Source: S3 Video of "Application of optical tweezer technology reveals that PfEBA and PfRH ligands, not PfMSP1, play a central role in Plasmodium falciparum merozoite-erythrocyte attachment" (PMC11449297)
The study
The authors use optical tweezers to move newly egressed Plasmodium falciparum merozoites and human erythrocytes, and test how inhibitors, antibodies and gene deletions affect attachment between them. A merozoite is placed between two erythrocytes for about 2-5 s, then one erythrocyte is pulled; its stretch just before the cells separate is used to calculate the detachment force.

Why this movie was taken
It shows the cΔPfMSP1 line (3D7 background), in which rapamycin switches on DiCre recombinase to disrupt the gene for the merozoite surface protein PfMSP1. The on-screen label reads "Rapamycin activated cΔPfMSP1". Purified schizonts were mixed with uninfected erythrocytes at 37°C. Single-panel brightfield, 60x water objective, no fluorescent marker; the laser traps are not marked by any dye. Recorded at 20 frames/s; playback speed is not stated and no clock or scale bar is visible in the frames supplied. The file contains more than one example, so the field of view changes.

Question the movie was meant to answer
What do egress and merozoite-erythrocyte interactions look like in rapamycin-treated cΔPfMSP1 parasites, including when an erythrocyte is pulled with the trap?

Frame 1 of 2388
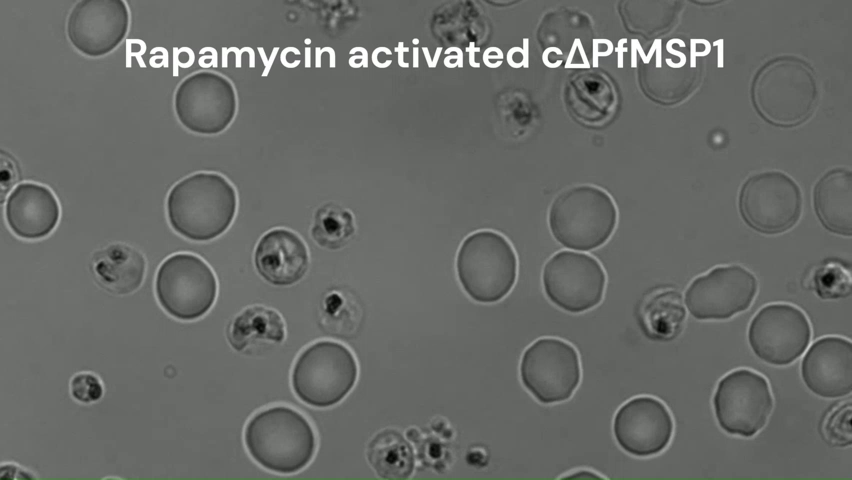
Malaria parasites at the end of their blood-stage cycle sit here among the erythrocytes their offspring must invade. The uninfected erythrocytes are smooth, haemoglobin-filled discs, while the schizonts are granular cells, each with a compact dark clump of haemozoin, the crystal left from digested haemoglobin. From other work, a mature schizont breaks first its vacuole membrane and then the host membrane, releasing roughly 16 to 32 merozoites that stay invasive for only minutes. Each must attach to an erythrocyte, often deforming it, then reorient and enter.

PfMSP1 is the abundant GPI-anchored protein on the merozoite surface. It was long proposed to make first contact with the erythrocyte, and its SUB1-processed form also binds host spectrin and aids egress. Disrupting its gene therefore tests two steps: whether merozoites get out and disperse, and how strongly they hold an erythrocyte when the trap pulls.

The system is now before or between egress events. One schizont near the centre has a lobed outline around its pigment, probably packed merozoites. A paler neighbour holds pigment in a faint body, perhaps a damaged or already emptied cell, and small round bodies cluster around another pigment clump, possibly unseparated merozoites. No erythrocyte is visibly being stretched. Loss of PfMSP1 cannot be judged from brightfield.

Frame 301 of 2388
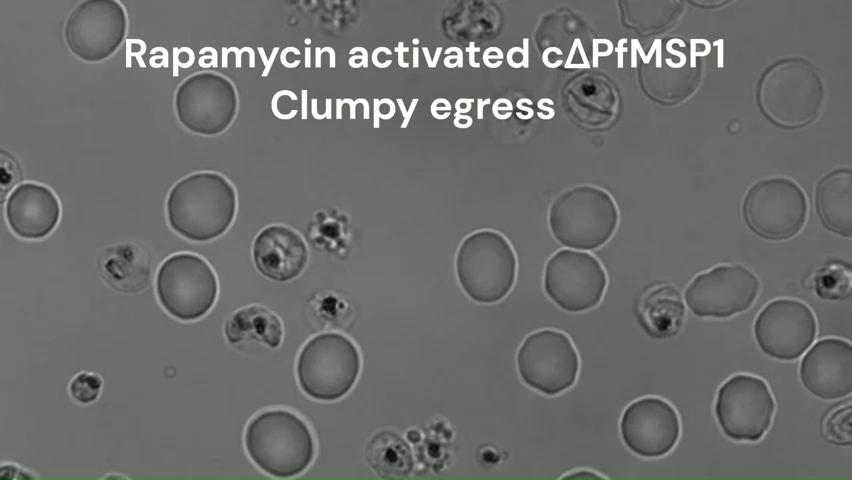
The central lobed schizont has now egressed, but its merozoites have not dispersed. It first became rounder, with merozoites arranged like petals around the haemozoin, then lost its boundary between frames 165 and 173, within about 0.4 s at the recording rate. The packed group drew in slightly as the boundary went, and separate bead-like merozoites resolved over about the next second. More than 6 s after opening they still cover the same area around the pigment, shifting only slightly. Opening was therefore quick, while separation stalled.

In normal egress, known from other work, proteases dismantle the vacuole membrane and the host's spectrin skeleton, and the recoiling host membrane throws merozoites outward. Because processed PfMSP1 binds spectrin, its loss could leave the skeleton incompletely disrupted, with remnants holding the merozoites together; merozoites lacking surface-anchored MSP1 were trapped in partly ruptured erythrocytes in earlier work (PMC4608996). Merozoites still joined to the residual body, or sticking to one another, would look the same, and brightfield cannot separate these. The on-screen label calls this clumpy egress, but one event without a control cannot tie it to PfMSP1 loss. No merozoite from this clump has reached an erythrocyte, so clumping may limit the supply of free invaders.

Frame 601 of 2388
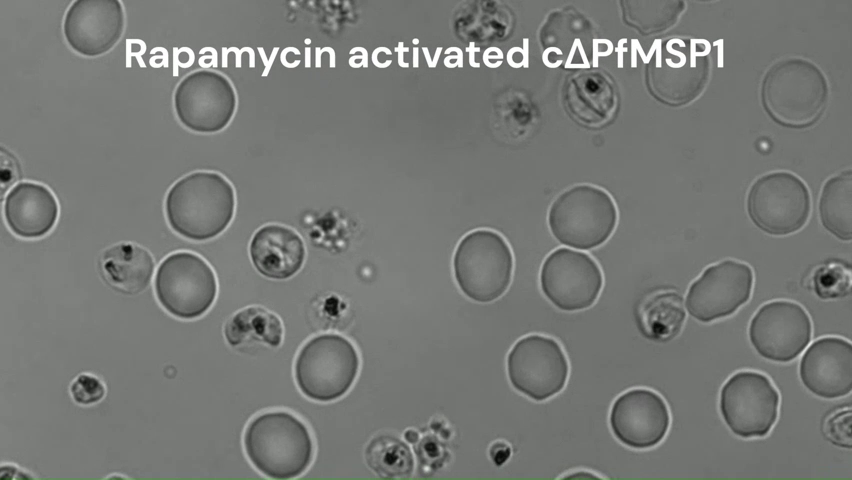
The egressed parasites are still held together. Most merozoites remain crowded around the haemozoin 300 frames later, about 15 s if playback matches the recording rate. They do rearrange, and the clump looks looser and less even by the end, so the tether seems flexible: probably sticky surfaces or remnants of membrane and skeleton rather than an intact sac.

One small body, probably a single merozoite out of the focal plane, appears at the clump's edge by frame 401 and is clearly separate by frame 501. It then stays within about an erythrocyte's width. This gradual departure looks like passive drift after a weak attachment gave way, unlike the outward throw known from normal egress. Separation is therefore slow and partial rather than fully stalled.

The nearby erythrocytes keep smooth outlines, with no visible attachment or deformation by merozoites from this clump. That says nothing yet about adhesive strength, because these merozoites have hardly met a target.

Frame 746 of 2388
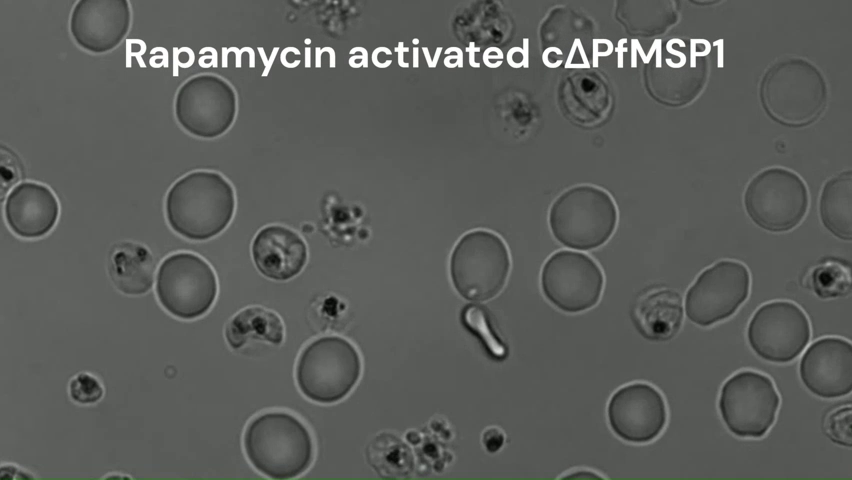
The freed merozoite has now been delivered to an erythrocyte and holds on. Merozoites cannot swim, so its straight trip away from the clump, completed by frame 673 (under 4 s at the recording rate), is almost certainly trap transport. The erythrocyte's edge was briefly pointed at the contact, then smooth by frame 698; the trap could have caused this, and no deep wrapping or entry follows.

The merozoite then stays at that pole while a second erythrocyte folds at frame 722 and is brought up edge-on by frame 746, as expected of a disc aligning in a trap. If the trap had left the merozoite, its own adhesion holds it there, so attachment appears possible after the gene-disrupting treatment. The merozoite is now nearly sandwiched between the two cells, but no pull has tested the bond's strength.

The clump is still loosening: another small body, probably a second merozoite, lies free between it and the neighbouring schizont.

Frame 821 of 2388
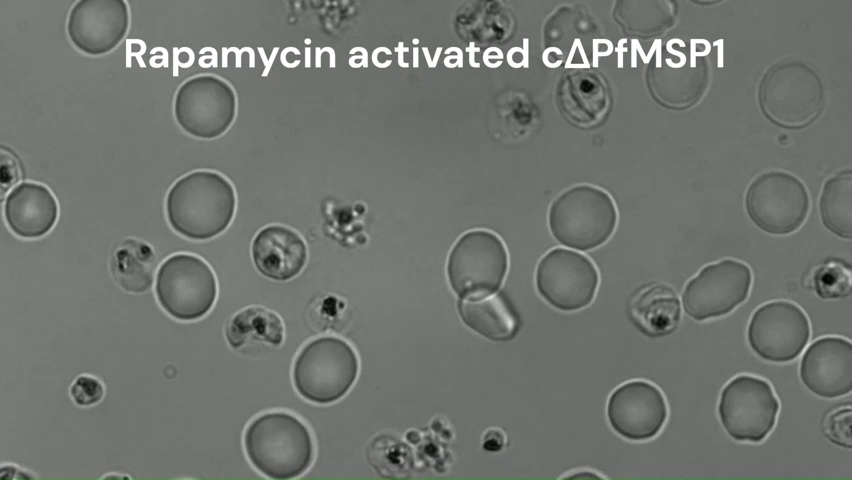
The merozoite now bridges two erythrocytes, the arrangement needed to test its grip. The second erythrocyte, still edge-on, reaches the merozoite-bearing pole by frame 759. From about frame 783 it opens into a broader, tilted shape while its near end stays at the merozoite, overlapping the first cell by frame 821. This probably means the trap holding it edge-on was released or shifted, letting the elastic spectrin skeleton and membrane relax the cell toward a disc.

The pair stays together for roughly 3 s at the recording rate, so the merozoite may be binding both membranes. A trap still holding one cell, or simple overlap in depth, could give the same view. Neither erythrocyte is drawn out at the contact and the merozoite does not enter, so bond strength remains untested.

Most sibling merozoites remain clumped around the haemozoin about 32 s after egress. The second small body keeps its place between the clump and the neighbouring schizont but fades to a barely visible ring, so it has probably drifted through focus rather than rejoined the clump.

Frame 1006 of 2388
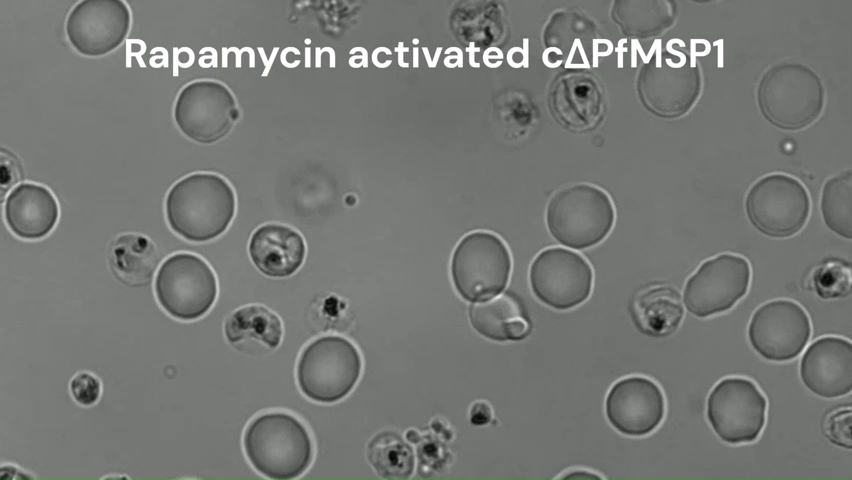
A second merozoite has left the clump and been delivered to a different erythrocyte, while the clump itself has been knocked out of the focal plane. Between frames 829 and 841, about 0.6 s at the recording rate, the clump shifts and blurs together with its haemozoin, while neighbouring cells do not move; one crisp merozoite stays behind. Another then emerges from the blur at about frame 849 and travels straight to an erythrocyte on the far side, touching it by frame 905. The trap was therefore probably brought to the clump to collect it, and laser pushing or heating of the haemozoin is a likely cause of the displacement. This is not evidence of spontaneous dispersal, and whether the blurred remnant is still joined cannot be seen.

As contact is made, that erythrocyte is pulled toward the merozoite: its far pole becomes pointed and its rim distorts at the contact from frame 909, easing by about frame 941. The trap could have caused this. The merozoite remains on the rim, suggesting adhesion, and no entry follows.

In the tested pair, the second erythrocyte relaxes into a flat, angular disc and stays against the merozoite for about 11 s, probably while the trap is elsewhere. By frame 1006 its far end folds and its overlap with the first cell shrinks, as expected if the trap regrips it. Neither membrane is clearly stretched.

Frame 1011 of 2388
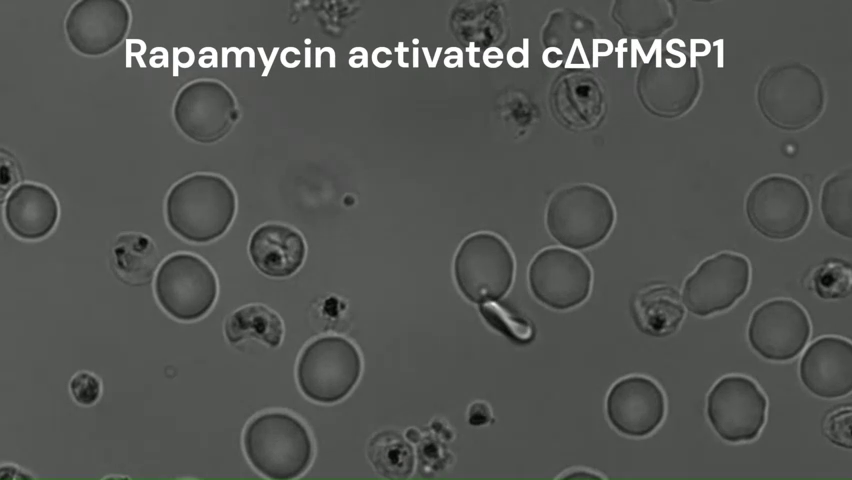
The second erythrocyte is now held edge-on again, and its overlap with the first cell has gone, so the pair meets only end to end at the pole carrying the merozoite. A disc in an optical trap lines its long dimension up with the beam, so the trap has probably regripped this cell, as suspected at frame 1006.

The turn from a partly folded disc to edge-on takes no more than about 0.2 s at the recording rate. The whole field darkens at the same time, but the other cells keep their places, so this is a real, rapid reorientation rather than a cut in the movie.

The merozoite remains a small refractile dot at the junction. With the overlap removed, adhesion through the merozoite becomes a better explanation for the joined ends, although the trap could still be pressing them together. Neither membrane is clearly drawn into a point, so the bond is not yet visibly loaded. The other merozoite also stays on its erythrocyte's rim, without entry.

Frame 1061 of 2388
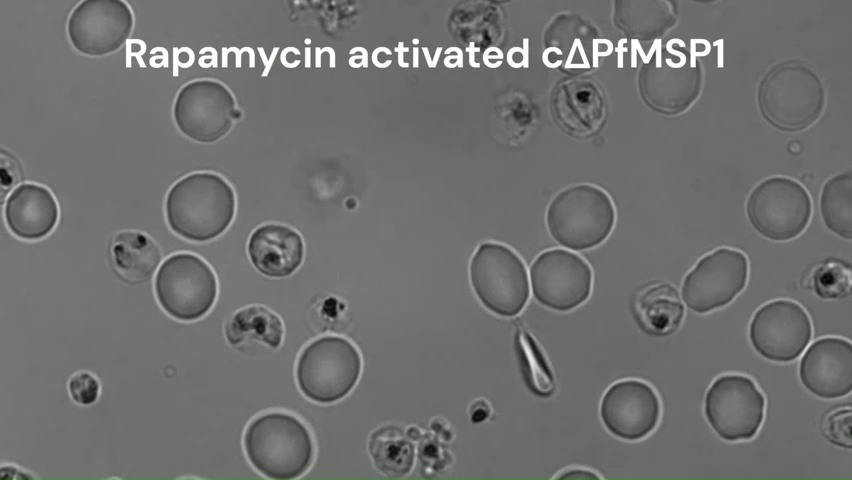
The merozoite's attachments are now under load and hold: the trap is pulling the second erythrocyte away, and the first is dragged after it. The edge-on cell swings into line by frame 1028 and then draws away. Over the same 2.5 s or so, the first erythrocyte shifts toward it, against a neighbouring cell, and lengthens along the pull axis. Its far pole becomes angular, probably where a trap or the coverslip resists the pull.

From frame 1044 a narrow gap, about a merozoite wide, separates the two membranes, with a faint small body in it. The first cell stays elongated and the second stays tapered toward the gap. A broken bond should let the spectrin-supported membranes recoil, so the merozoite is probably still gripping both cells. This makes simple overlap or pushing unlikely, and suggests that adhesion persists after gene disruption. Its strength relative to controls cannot be judged from this, since detachment is not yet visible.

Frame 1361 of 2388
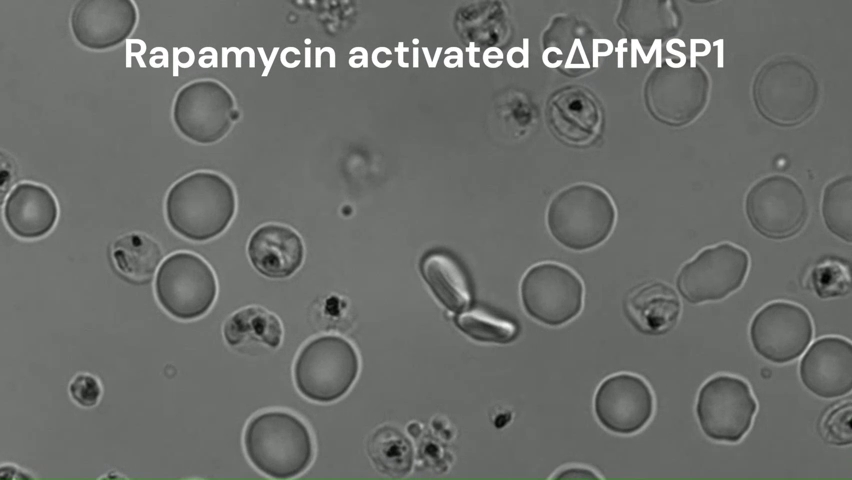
The merozoite's bond has outlasted the first erythrocyte's own anchorage. The pull continues after frame 1061, sharpening both ends of the first cell into points, until its far pole suddenly comes free between frames 1089 and 1093, within about 0.2 s at the recording rate. That cell recoils toward the second while the merozoite still spans the gap; it then rounds up and the gap closes by about frame 1133. The first erythrocyte had therefore probably been stuck to the coverslip at that pole, and this attachment failed before either merozoite contact did.

Between frames 1205 and 1217 the freed cell folds and turns edge-on, as expected if a trap now grips it, and is displaced the opposite way with the second cell still attached. It separates cleanly from a neighbouring erythrocyte it had been touching, which suggests that the merozoite, rather than general cell stickiness, joins the pair. By frame 1361 both cells have broadened from edge-on, so the load has eased, and the pair bends at the junction with a small body, probably the merozoite, beside it. The attachment seems small and flexible.

Adhesion thus persists about 15 s at the recording rate after the first pull, but its detachment force remains unknown. The other rim-bound merozoite also stays put, and neither visibly enters.

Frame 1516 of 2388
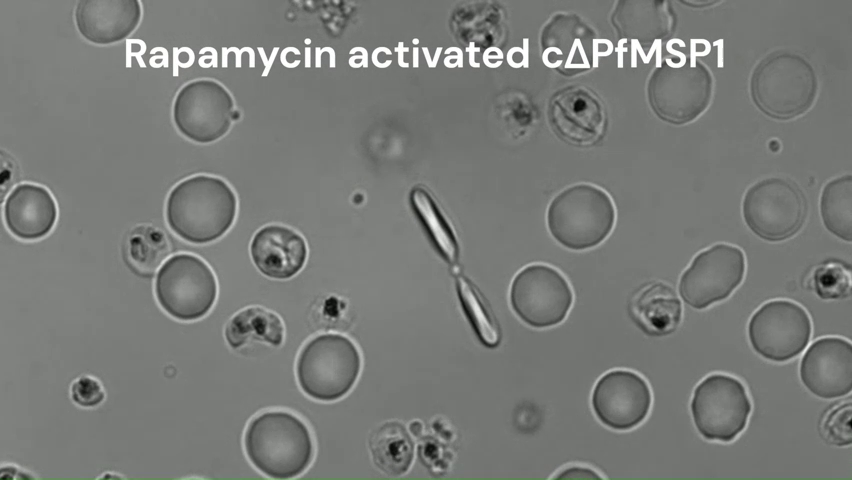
The merozoite is now clearly the sole visible link between the two erythrocytes, and its attachments hold as both cells are stretched. The load first eases: by frame 1413 both cells open from edge-on toward flatter discs, still joined, with the merozoite beside the junction. By frame 1439 both are edge-on again and lined up end to end, so traps probably grip each cell.

Over the next 4 s or so at the recording rate, the pair lengthens and both erythrocytes change from the dumbbell profile of a biconcave disc seen edge-on to narrow spindles drawn toward the merozoite. Force is therefore passing through its small contacts into each spectrin-supported membrane, which resists elastically. The round body in the gap confirms the bridge inferred at frame 1061.

Neither contact has given way and no entry is visible. Substantial adhesion therefore remains after gene disruption, but without detachment or a control, any weakening cannot be judged. The other rim-bound body stays attached too.

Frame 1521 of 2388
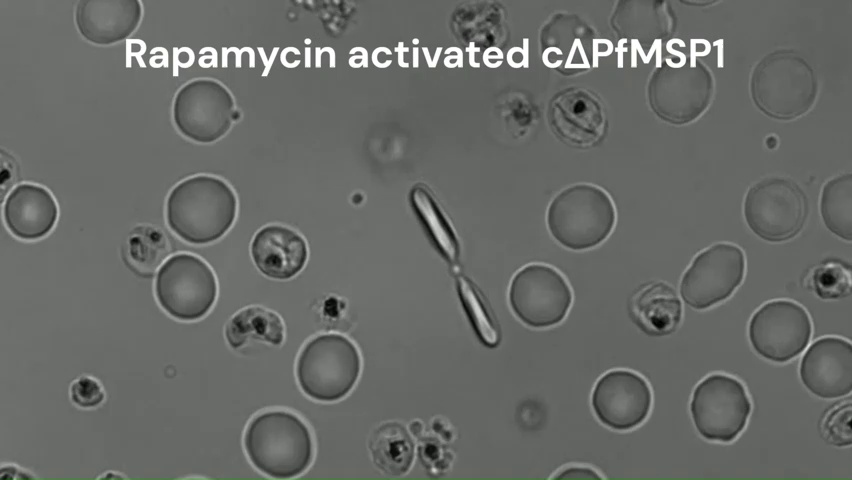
The merozoite keeps its hold on both erythrocytes, and the system is essentially unchanged over these 0.25 s at the recording rate. Both cells remain narrow spindles tapering to the small round body between them, with no recoil at either contact and no measurable further lengthening. The traps' pull is therefore probably balanced by elastic tension in the two spectrin-supported membranes, with the merozoite's contacts carrying that tension without visibly slipping.

The field darkens somewhat, but neighbouring cells keep their places and the pair keeps its shape and alignment, so the darkening is not a sign of a change in adhesion. The other merozoite also stays put on its erythrocyte's rim. With no detachment yet, the force this bond can withstand is still unknown.

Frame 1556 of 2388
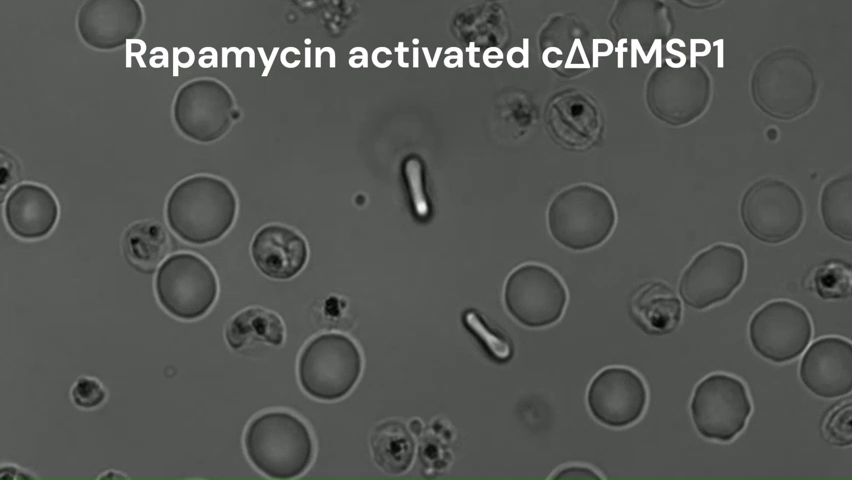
The merozoite's weaker attachment has failed under load: the bridge is still intact at frame 1525 and broken by frame 1529, within about 0.2 s at the recording rate. The merozoite stays on the tip of the first erythrocyte, the one it was first placed on, so its later contact with the second erythrocyte gave way. A bridge pulled from both sides breaks at its weaker bond, so the surviving contact was probably stronger, larger or longer established.

The second erythrocyte recoils almost fully by frame 1529, while the first takes about another second, and both settle from spindles into shorter dumbbells, each losing nearly a fifth of its length. This is the elastic return of the spectrin-supported membrane, and the stretch just before release is what gives the detachment force. No lasting membrane tether is visible.

The merozoite fades in place beside the tip from about frame 1541 as its host turns slightly, and is not distinguishable by frame 1556; it probably left focus, but could have detached. Adhesion after gene disruption is therefore substantial yet breakable, and still needs a control for comparison.

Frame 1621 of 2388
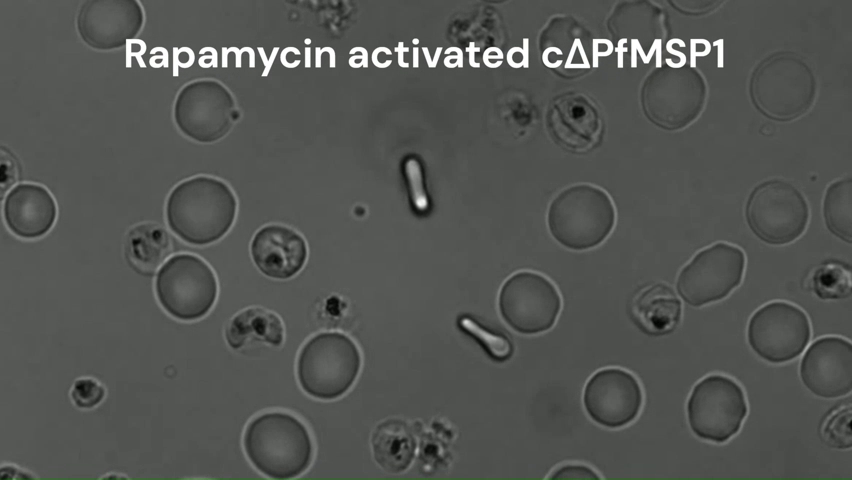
The two erythrocytes stay apart after the merozoite's bond broke, and neither draws out a tether or returns to its partner, so the detachment was complete. Both keep short dumbbell profiles over roughly 3 s at the recording rate, which suggests the spectrin-supported membranes finished nearly all of their visible elastic recoil before frame 1556. The stretch was therefore largely reversible, as the force calculation requires.

The cell that kept the merozoite tips partly open at frames 1599–1610, then is edge-on again by 1621. A free disc would tend to settle flat, so a trap is probably still aligning it. The merozoite still cannot be distinguished at its former contact; the bright spot at that end could be refraction through the thick rim. The other erythrocyte now lies against its neighbouring disc, with no sign of adhesion.

The other merozoite also remains in place on its erythrocyte's rim, about 36 s after first contact, with no entry and no deformation now visible. This is persistent attachment, not evidence of invasion.

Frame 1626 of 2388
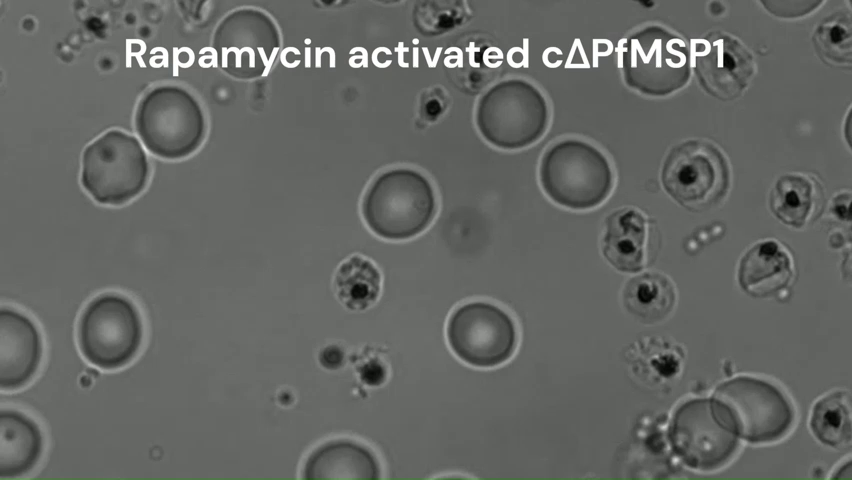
The movie has cut to a second group of parasites from the same line, so this is a new example, and the final fates of the earlier attached body and the separated pair are unknown.

Here, egress seems to be at several stages at once. Between the erythrocytes, one schizont shows rounded units packed around its haemozoin, probably fully formed merozoites still enclosed and close to release. Just beyond it, another pigment clump is fringed by small round bodies, probably merozoites that have been released but remain clustered. Three bright beads in a row among the schizonts could be merozoites stuck to each other, though echinocytic fragments or vesicles would look similar. These arrangements fit the poor dispersal seen after the first egress, but no release was seen here and no control is shown.

Small bodies also touch a few erythrocyte rims, suggesting possible attachment. The nearby erythrocytes are discs, with none visibly stretched, so no bond is being tested yet.

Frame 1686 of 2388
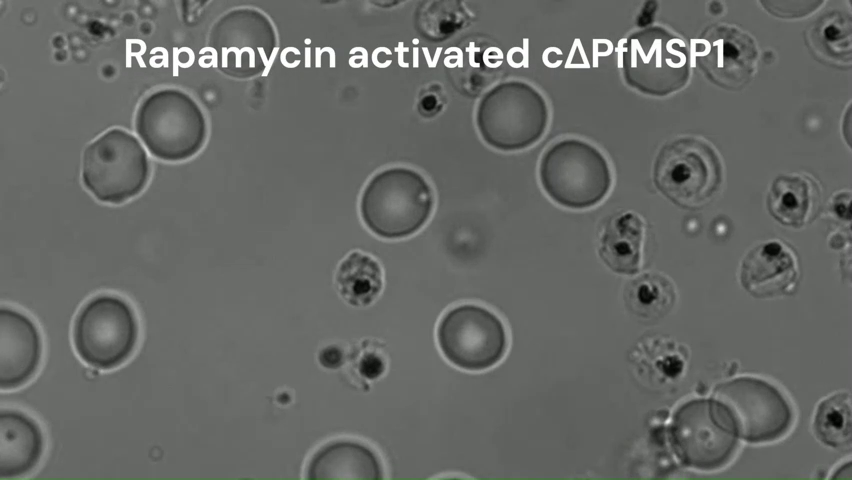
A small body, probably a merozoite, is wandering over the central erythrocyte. It moves inward from frame 1626 to about 1636, then outward, and becomes a crisp bright dot just inside the rim by frame 1686, about 3 s in all at the recording rate. Merozoites cannot swim, and this inward-then-outward path with changing focus fits passive Brownian movement over the curved membrane better than a trap carrying it. The erythrocyte stays round, with no dent or wrapping, and overlap in depth means attachment is not yet established.

The packed schizont still holds its merozoites around the haemozoin, and the clustered bodies beyond it remain together, so no new egress or dispersal has occurred. In the row of three beads, two swing to overlap from about frame 1665 while the third moves farther from them. The group is therefore flexible or only loosely joined, but this does not settle whether they are merozoites or vesicles.

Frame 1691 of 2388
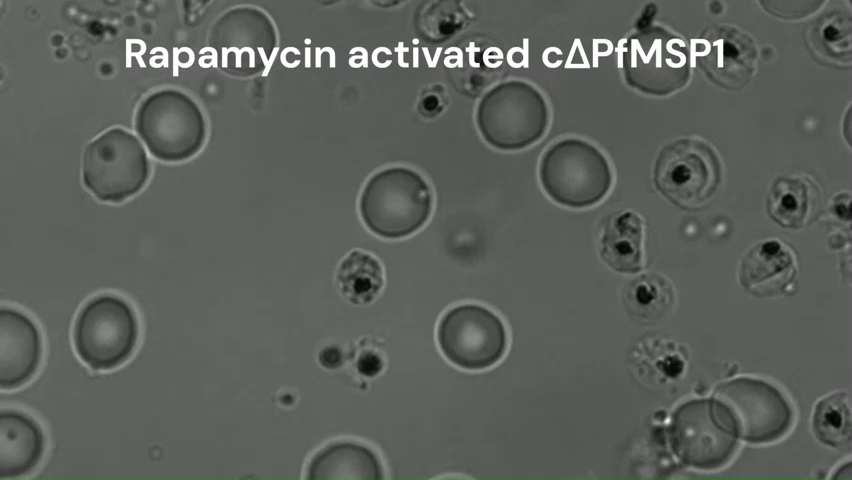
The system is essentially unchanged over these 0.25 s at the recording rate: the small body, probably a merozoite, has stopped moving outward and stays just inside the rim of the central erythrocyte. Attachment or simply a short interval could explain the pause. The erythrocyte keeps its round outline, so its spectrin-supported membrane shows no sign of the wrapping or indentation that often precedes invasion in other work.

The packed schizont still encloses its merozoites, and the clusters around haemozoin beyond it remain together, so neither egress nor dispersal has advanced. Loose bodies shift by only a fraction of their own width, as expected of Brownian motion or drift. No second erythrocyte has been brought to the merozoite, and its adhesion remains untested.

